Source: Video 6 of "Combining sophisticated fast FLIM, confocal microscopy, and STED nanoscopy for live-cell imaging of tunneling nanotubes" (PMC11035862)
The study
The authors develop low-light imaging methods, using red/near-infrared dyes and fluorescence lifetime data, to film tunneling nanotubes (TNTs), thin processes that connect distant cells, in living cultured human pleural mesothelial H28 cancer cells. These cells form TNTs spontaneously; the thicker, longer type is called TNT1 and the thinner, shorter type TNT2.

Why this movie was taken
It is part of the single-dye STED (super-resolution) time-lapses. Untreated living H28 cells carry only the mitochondrial dye LBL-Dye M715, shown in yellow; plasma membrane, actin and nuclei are not labelled, so the outlines of the TNT1 and the cell bodies are not directly visible. Single panel; each frame is a maximum intensity projection of a z-stack, processed by lifetime denoising to reduce background. One image every 30 s for 20 min (40 frames), at 37°C. No clock or scale bar is visible in the first and last frames, and the scale is not known.

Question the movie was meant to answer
What do mitochondria inside a TNT1 look like, and do their positions change over time, and if so, how?

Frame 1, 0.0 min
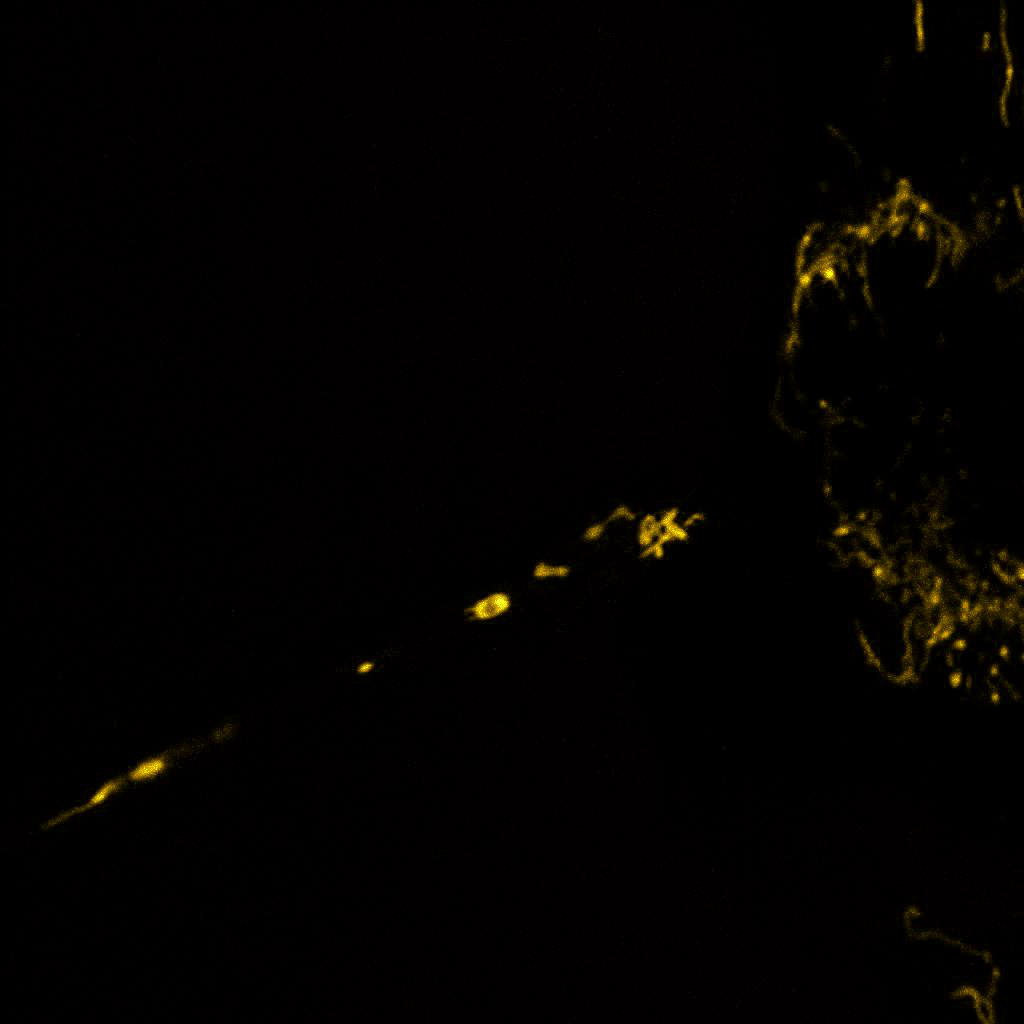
A cultured H28 mesothelioma cell appears to have a TNT1 running away from it, and mitochondria sit along that bridge. Only mitochondria carry dye, so I infer the tube from about half a dozen separate mitochondria or clusters lined up across otherwise empty space. The tube's junction with the cell is not visible, and neither is a partner cell at its far end.

Thick TNTs in other work contain microtubules as well as actin. Kinesin and dynein, coupled to mitochondria through Miro and TRAK adaptors, can haul them along such tracks and sometimes into the neighbouring cell. The time-lapse tests whether these mitochondria travel, in which direction, and whether they change shape.

At the start, the cell body holds a branched network of thin mitochondria around dark areas, the largest probably the nucleus. In the tube, the mitochondria are discontinuous and varied. The one farthest from the cell is drawn out along the tube axis, with swellings joined by a thin strand, as if confined or pulled. Nearer the cell lie a small dot, a plump oval with a dimmer centre, a short rod and a curved filament. A branched, looped cluster lies closest to the cell, probably where the tube is wider. One frame cannot show whether any of them is moving.

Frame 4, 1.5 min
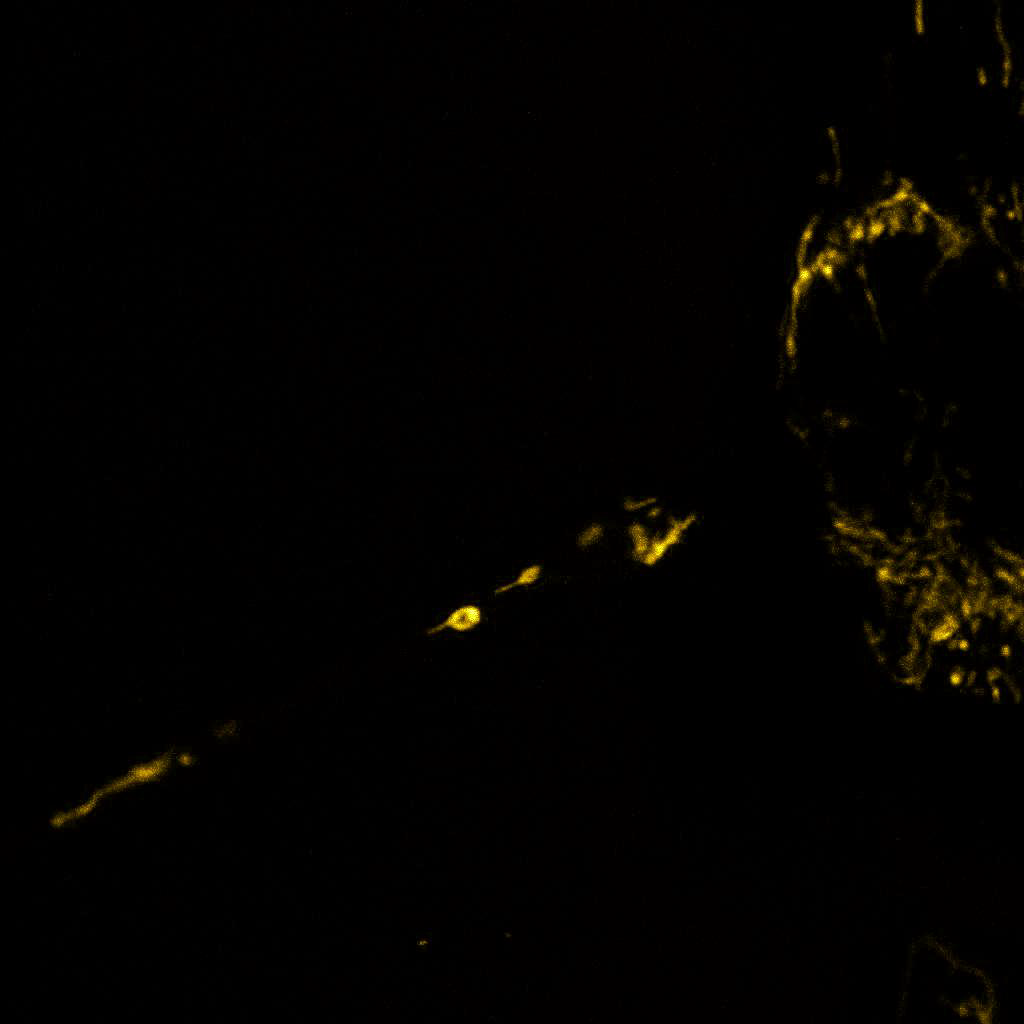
Mitochondria along the inferred TNT1 are moving independently and in both directions, which argues against bulk flow or drift of the whole tube. The small dot advanced toward the visible cell until 1.0 min. The plump oval meanwhile shifted away from that cell, mostly in the first 30 s. By 1.5 min the dot is no longer separate; it may have met the oval's tail, but overlap, fusion and leaving detection all remain possible.

The oval now has a dark centre and a thin tail pointing away from the cell. The neighbouring rod bent into a C, then became a tadpole with its tail pointing the same way. Such leading tails suggest motors pulling membrane along a track, probably microtubules, while the bulkier body lags. The ring-like body could be a looped or a swollen mitochondrion.

The farthest mitochondrion lengthened outward, then drew back, so it shows no net outward travel. The cluster nearest the cell extended a thin arm along the tube at 1.0 min that is gone by 1.5 min, while the cluster stayed in place; probing of this kind can start and end within a minute. The cell-body network remodelled only modestly.

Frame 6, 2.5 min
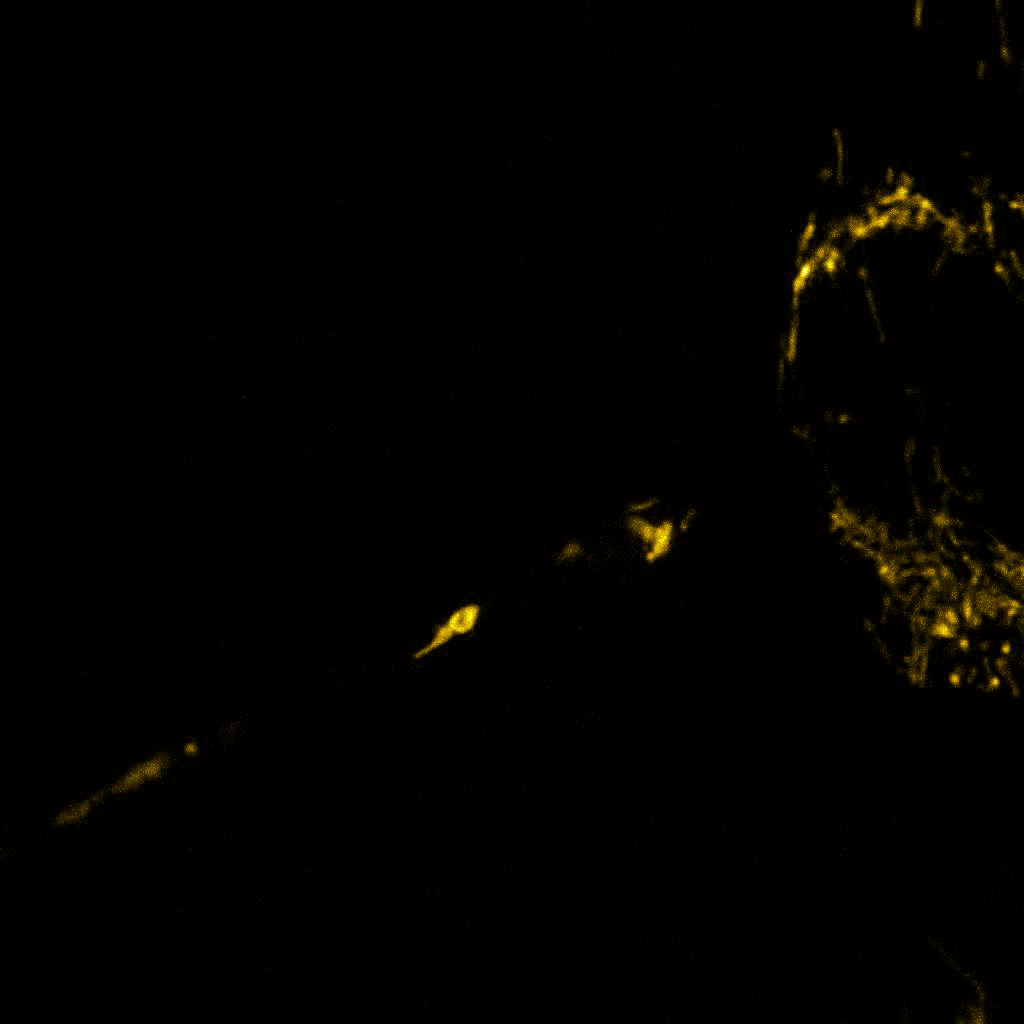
The tadpole-shaped mitochondrion has probably travelled outward, away from the visible cell, and met the ring-bodied one. By 2.0 min it is gone from its old place, and the ring's dark centre is partly filled. By 2.5 min the ring body, which has hardly moved, carries a new swelling on its outward side and a longer, thicker tail, and their joint signal has risen by about as much as the tadpole carried. This fits the newcomer sliding alongside or fusing with it, with its tail still leading as expected for motor pulling. A projection of one dye cannot separate fusion from overlap.

A faint mitochondrion lies behind them. It carries about the same signal as the faint one seen earlier near the cluster and less than half the tadpole's, so it probably is that one, moved outward by 2.0 min and then slipped back slightly; the tadpole retreating and rounding up is less likely.

The cluster's arm toward the cell has thinned and now looks detached, by fission or because its bridge is too thin to detect. The farthest mitochondrion stays in place but loses over a third of its signal during this interval, most clearly in its middle strand, while the cell-body network does not dim; defocus or dye loss in that stretch could explain this.

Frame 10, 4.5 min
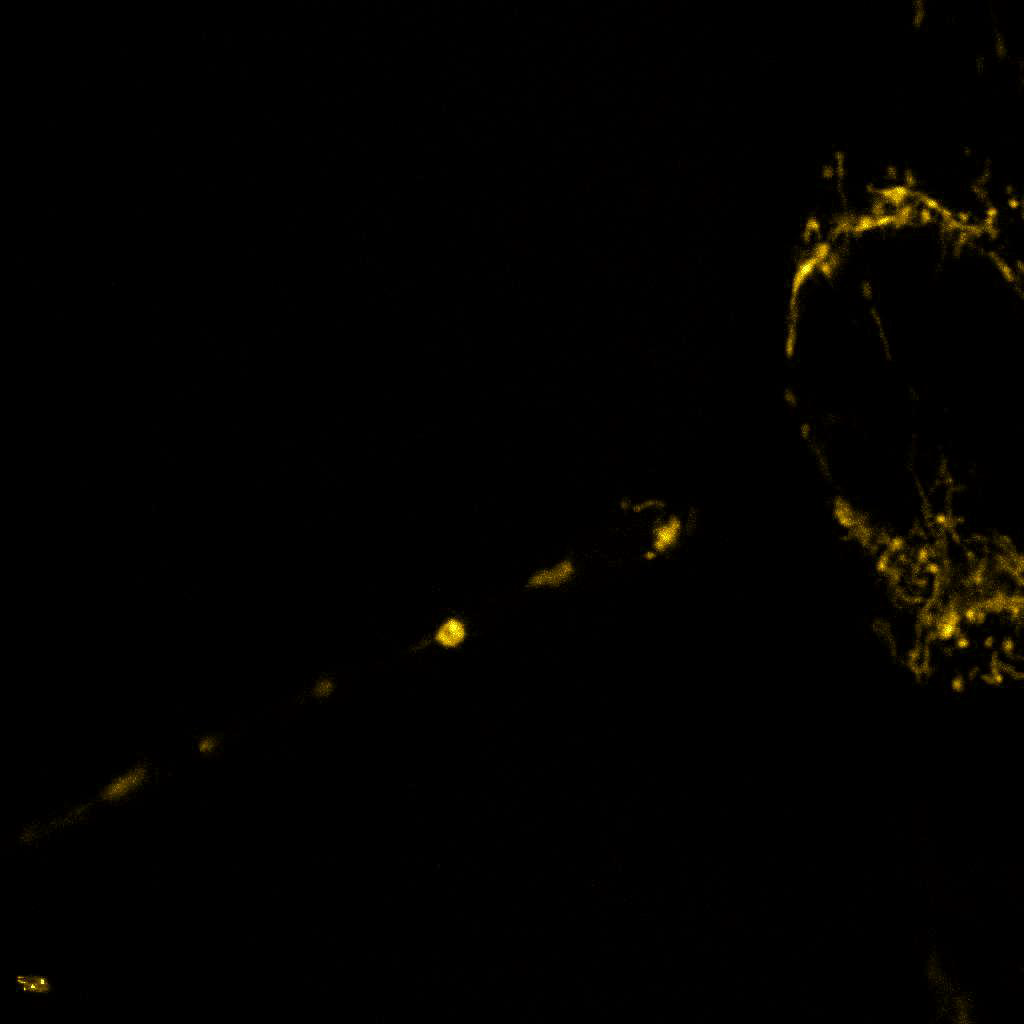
Mitochondria along the inferred TNT1 now travel mainly outward, and they exchange or pass partners on the way. By 3.0 min the swelling beside the ring-bodied mitochondrion has separated, and it keeps moving away from the visible cell through 4.5 min, growing dimmer. This supports a newcomer that passed the ring or joined it only briefly, although fission of the ring's own tail would look similar. The ring rounds up and creeps outward, its thin tail still leading; tension released at separation could explain the rounding.

The cluster also feeds the bridge: its outer arm separates by 3.0 min, probably becoming the round body that lies farther out at 3.5 min. By 4.0 min that body and the fainter mitochondrion ahead form one larger mass, which stretches along the tube by 4.5 min, through fusion or close overlap.

The farthest mitochondrion now does shift outward, its leading part thin and faint. A dot behind it moves briefly cellward by 3.0 min and then largely stalls, so transport remains individual, as expected for motors rather than bulk flow.

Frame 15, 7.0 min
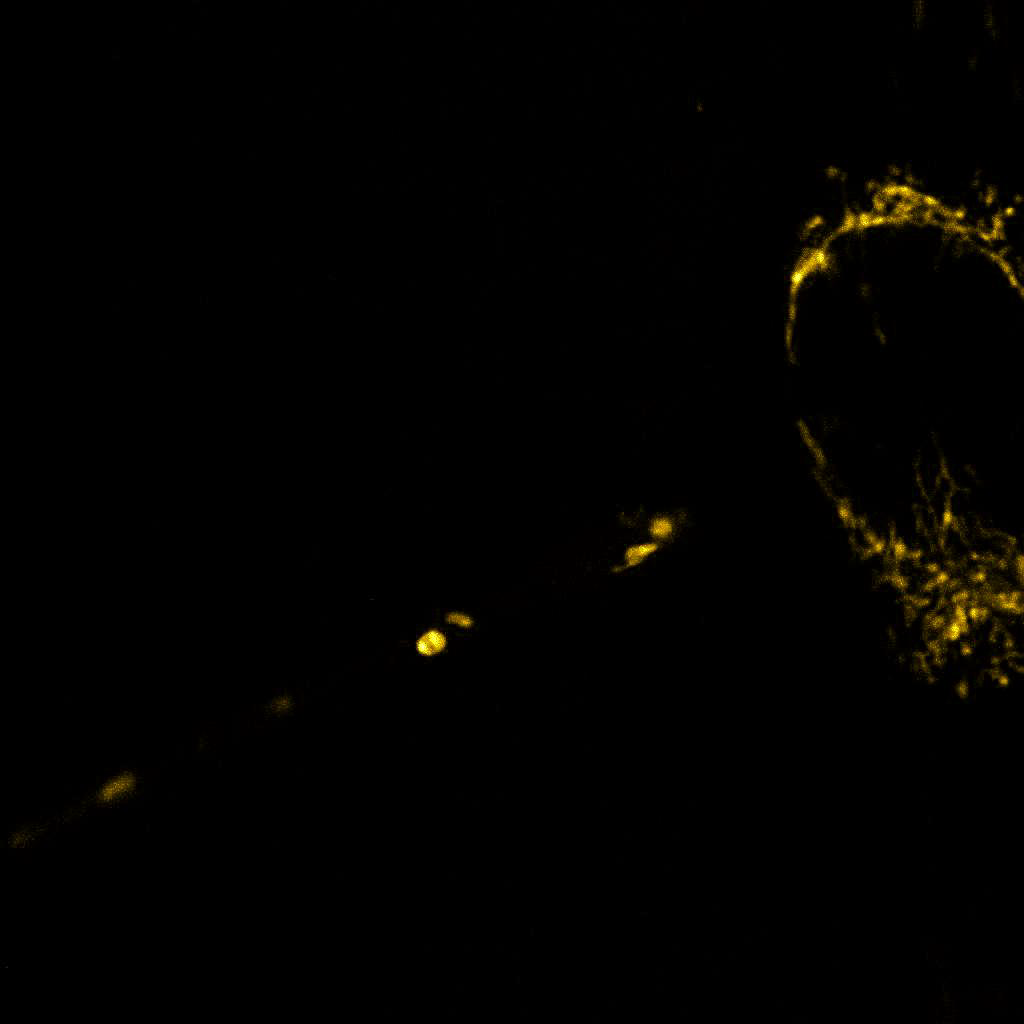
The mitochondria between the visible cell and the ring-bodied one separate and head opposite ways along the inferred TNT1, so transport is reversible rather than steadily outward. The larger mass from 4.5 min splits by 5.0 min into two parts that share its signal about equally. The more compact part moves quickly outward to just behind the ring, then follows it slowly. This favours overlap or brief joining over lasting fusion.

The other part lags, advances until 6.0 min, then apparently reverses, lying nearer the cell and longer at 6.5 min and reaching the cluster by 7.0 min. A switch from kinesin- to dynein-driven pulling, or onto an oppositely oriented microtubule, could cause this. Its signal doubles between 6.0 and 6.5 min, so it may have come into focus, or a different mitochondrion may have appeared. A fresh arm leaving the cluster is less likely, because the cluster loses no signal. If it did return, its outward tail now trails, so a tail's direction alone is weak evidence of travel.

The ring creeps outward as its tail fades, a dark band now dividing its body, perhaps folded membrane. The dim mitochondrion beyond it drifts outward with a brief step back. The next dot steps outward between 5.0 and 6.0 min and then almost fades, and the farthest mitochondrion barely moves.

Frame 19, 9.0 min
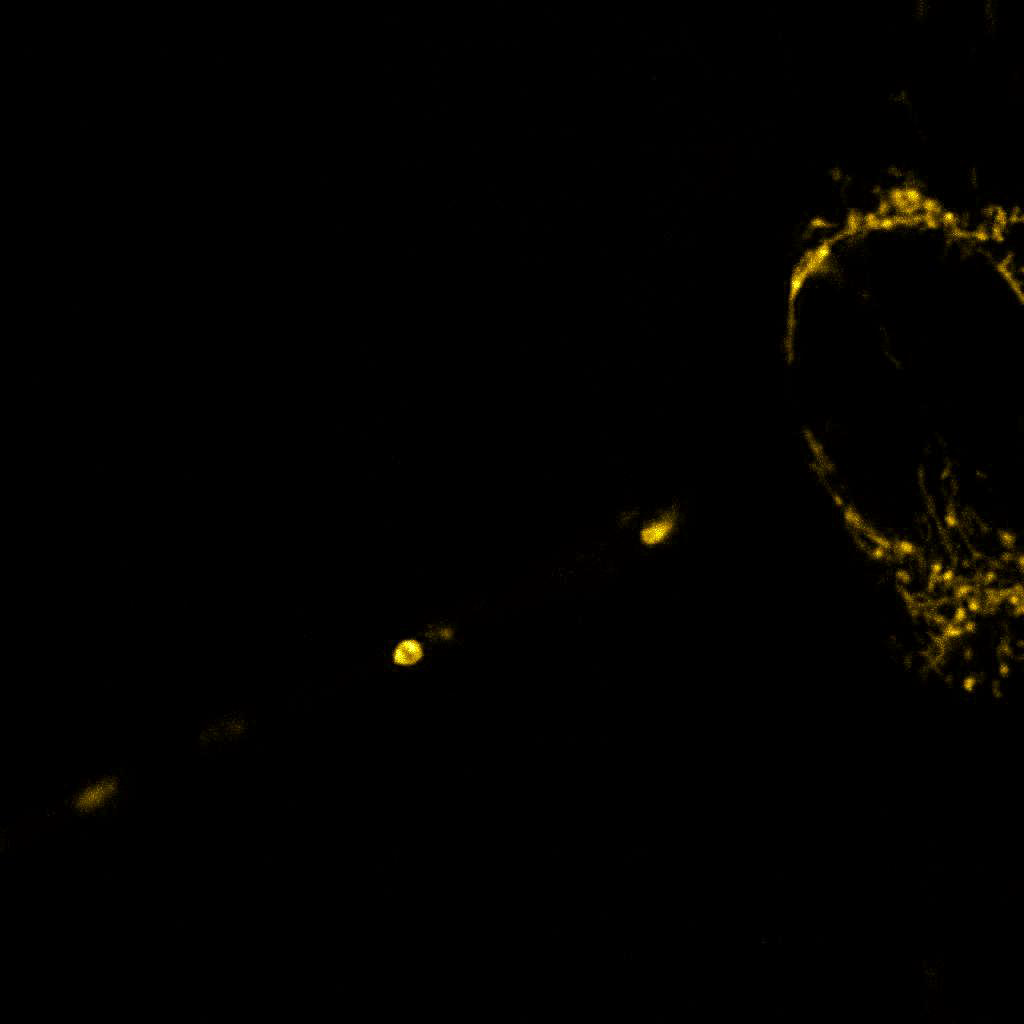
The mitochondrion that had apparently turned back joins or overlaps the cluster near the visible cell, while those farther along the inferred TNT1 advance outward at different rates. By 7.5 min the returning mitochondrion and the cluster's round body form one elongated mass, and the outward tail is gone. This supports the reversal over a fresh arm leaving. Afterwards the mass stays compact and nearly stationary, which would suit fusion or shared docking, though one dye cannot tell these apart.

The ring-bodied mitochondrion keeps inching outward, with its smaller, dimming follower close behind. The dim one beyond jumps ahead between 7.5 and 8.0 min, spreads along the tube, probably reaches the faint dot, then slows. The farthest mitochondrion also moves, mostly after 8.0 min. Such uneven runs and pauses fit individual motor pulling better than flow or tube stretching, although a slight sideways shift of the tube may contribute. Its faint leading part leaves view or detection. The ring stays bright, so uniform bleaching cannot explain the dimming of others.

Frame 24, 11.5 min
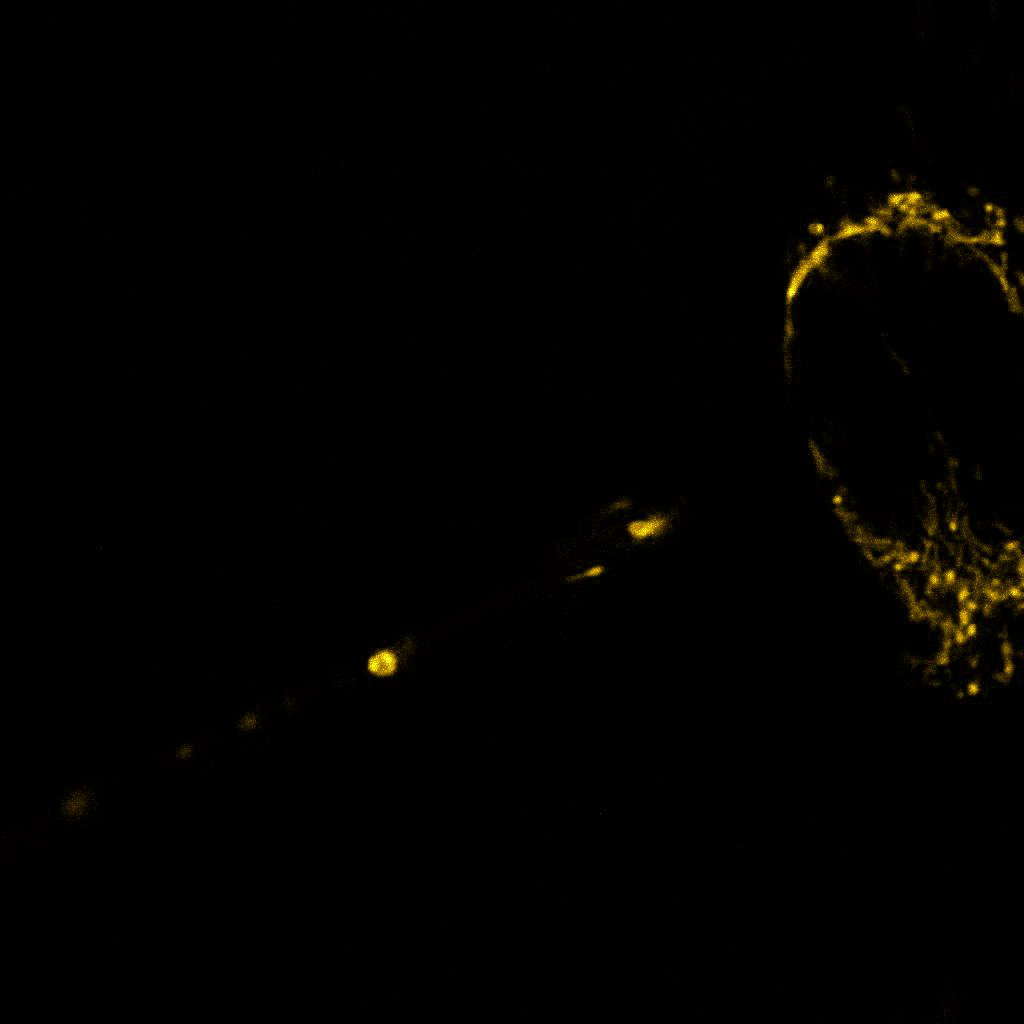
The cluster near the visible cell sends another small mitochondrion into the inferred TNT1, so its compact phase was a pause rather than a permanent merger. A bud appears by 10.0 min, becomes an outward arm by 10.5 min, and lies apart by 11.0 min. It then barely advances, though its outward tail becomes clearer. Motor pulling followed by fission would fit, as would an already separate mitochondrion sliding out from overlap. Another, fainter one lies to the opposite side of the cluster, supporting a wider tube base there.

Farther out, the dim mitochondrion moves cellward after 10.0 min while the ring-bodied one in the same tube moves outward, so at least one of them is carried independently of the tube; by 11.5 min two dots stand apart, one well ahead. Fission or separation of overlapping neighbours could explain this.

The ring-bodied mitochondrion keeps creeping outward. Its dark centre is clearest near 10.5 min and only less distinct by 11.5 min; a loop, or a sphere with a dent in it, would both look like this, the latter being common in uncoupled mitochondria elsewhere [PMC5762872]. Its follower nearly fades. The farthest one inches outward, rounding and losing over half its signal; defocus or lower dye retention are possible.

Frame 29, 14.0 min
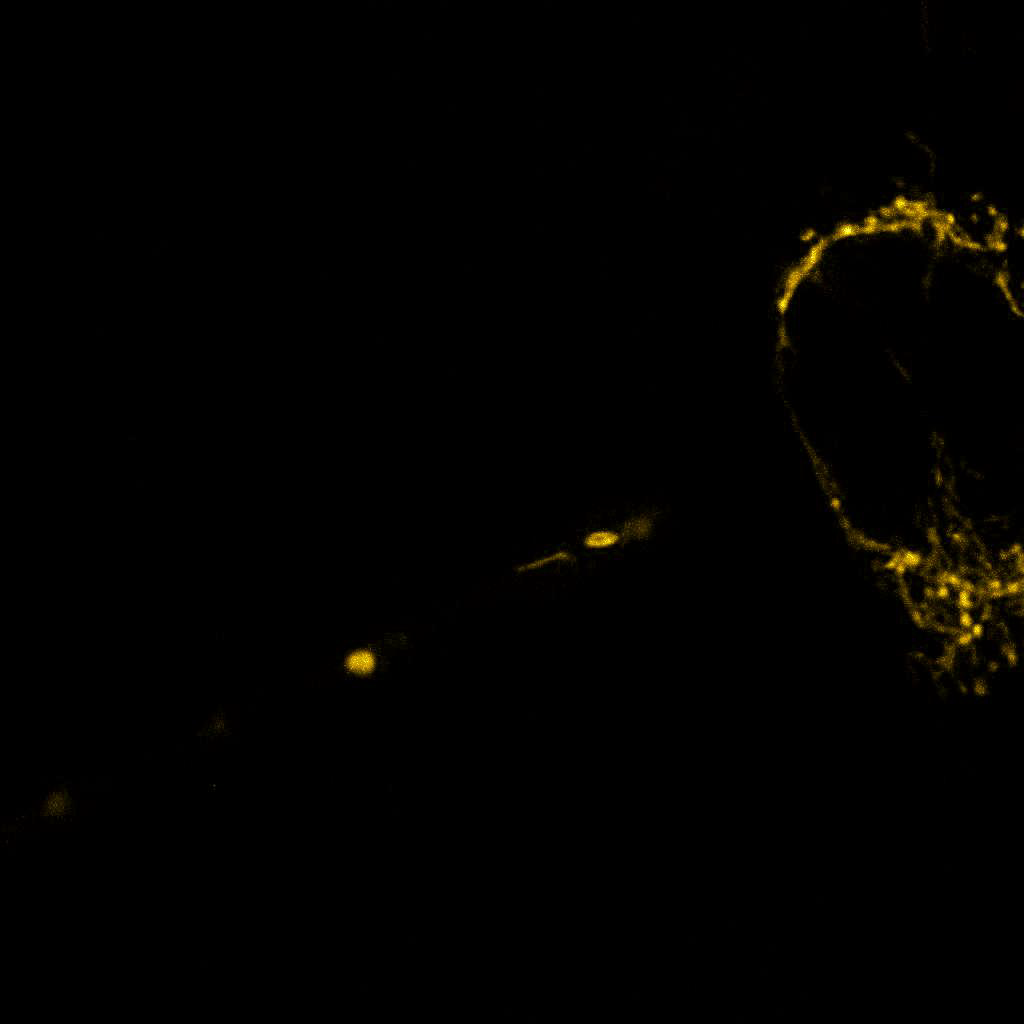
The cluster near the visible cell feeds a larger mitochondrion into the inferred TNT1. Until 13.0 min the cluster mostly reshapes, briefly linking to its faint neighbour; between 13.5 and 14.0 min its bright part jumps outward as a ring-like oval, leaving a dim remnant. Fission under motor pulling would fit, as would one organelle sliding off another. The ring shape could be a loop or swelling seen once it lies apart.

The mitochondrion released earlier pauses, advances by 13.0 min, slips back slightly, then stretches into a thin rod, its stop-and-go motion fitting motor pulling. At 13.0 min faint, elongated pieces appear behind the original ring-bodied one, then fade; these could be its follower stretching or crossing focus.

The tube itself also moves. Between 12.5 and 14.0 min the original ring-bodied mitochondrion, the faint dots beyond it and the farthest one shift sideways together, by about a third of the ring's width, while the cell body stays put. Tube movement could therefore add to the outward creep, which is similar for the ring and the farthest one, but it cannot explain the oval's faster jump. The ring's dark centre fills, and by 14.0 min its edge has blurred and dimmed, so this stretch may also have shifted in depth. The dots between them advance, the leading one fading from detection by 14.0 min.

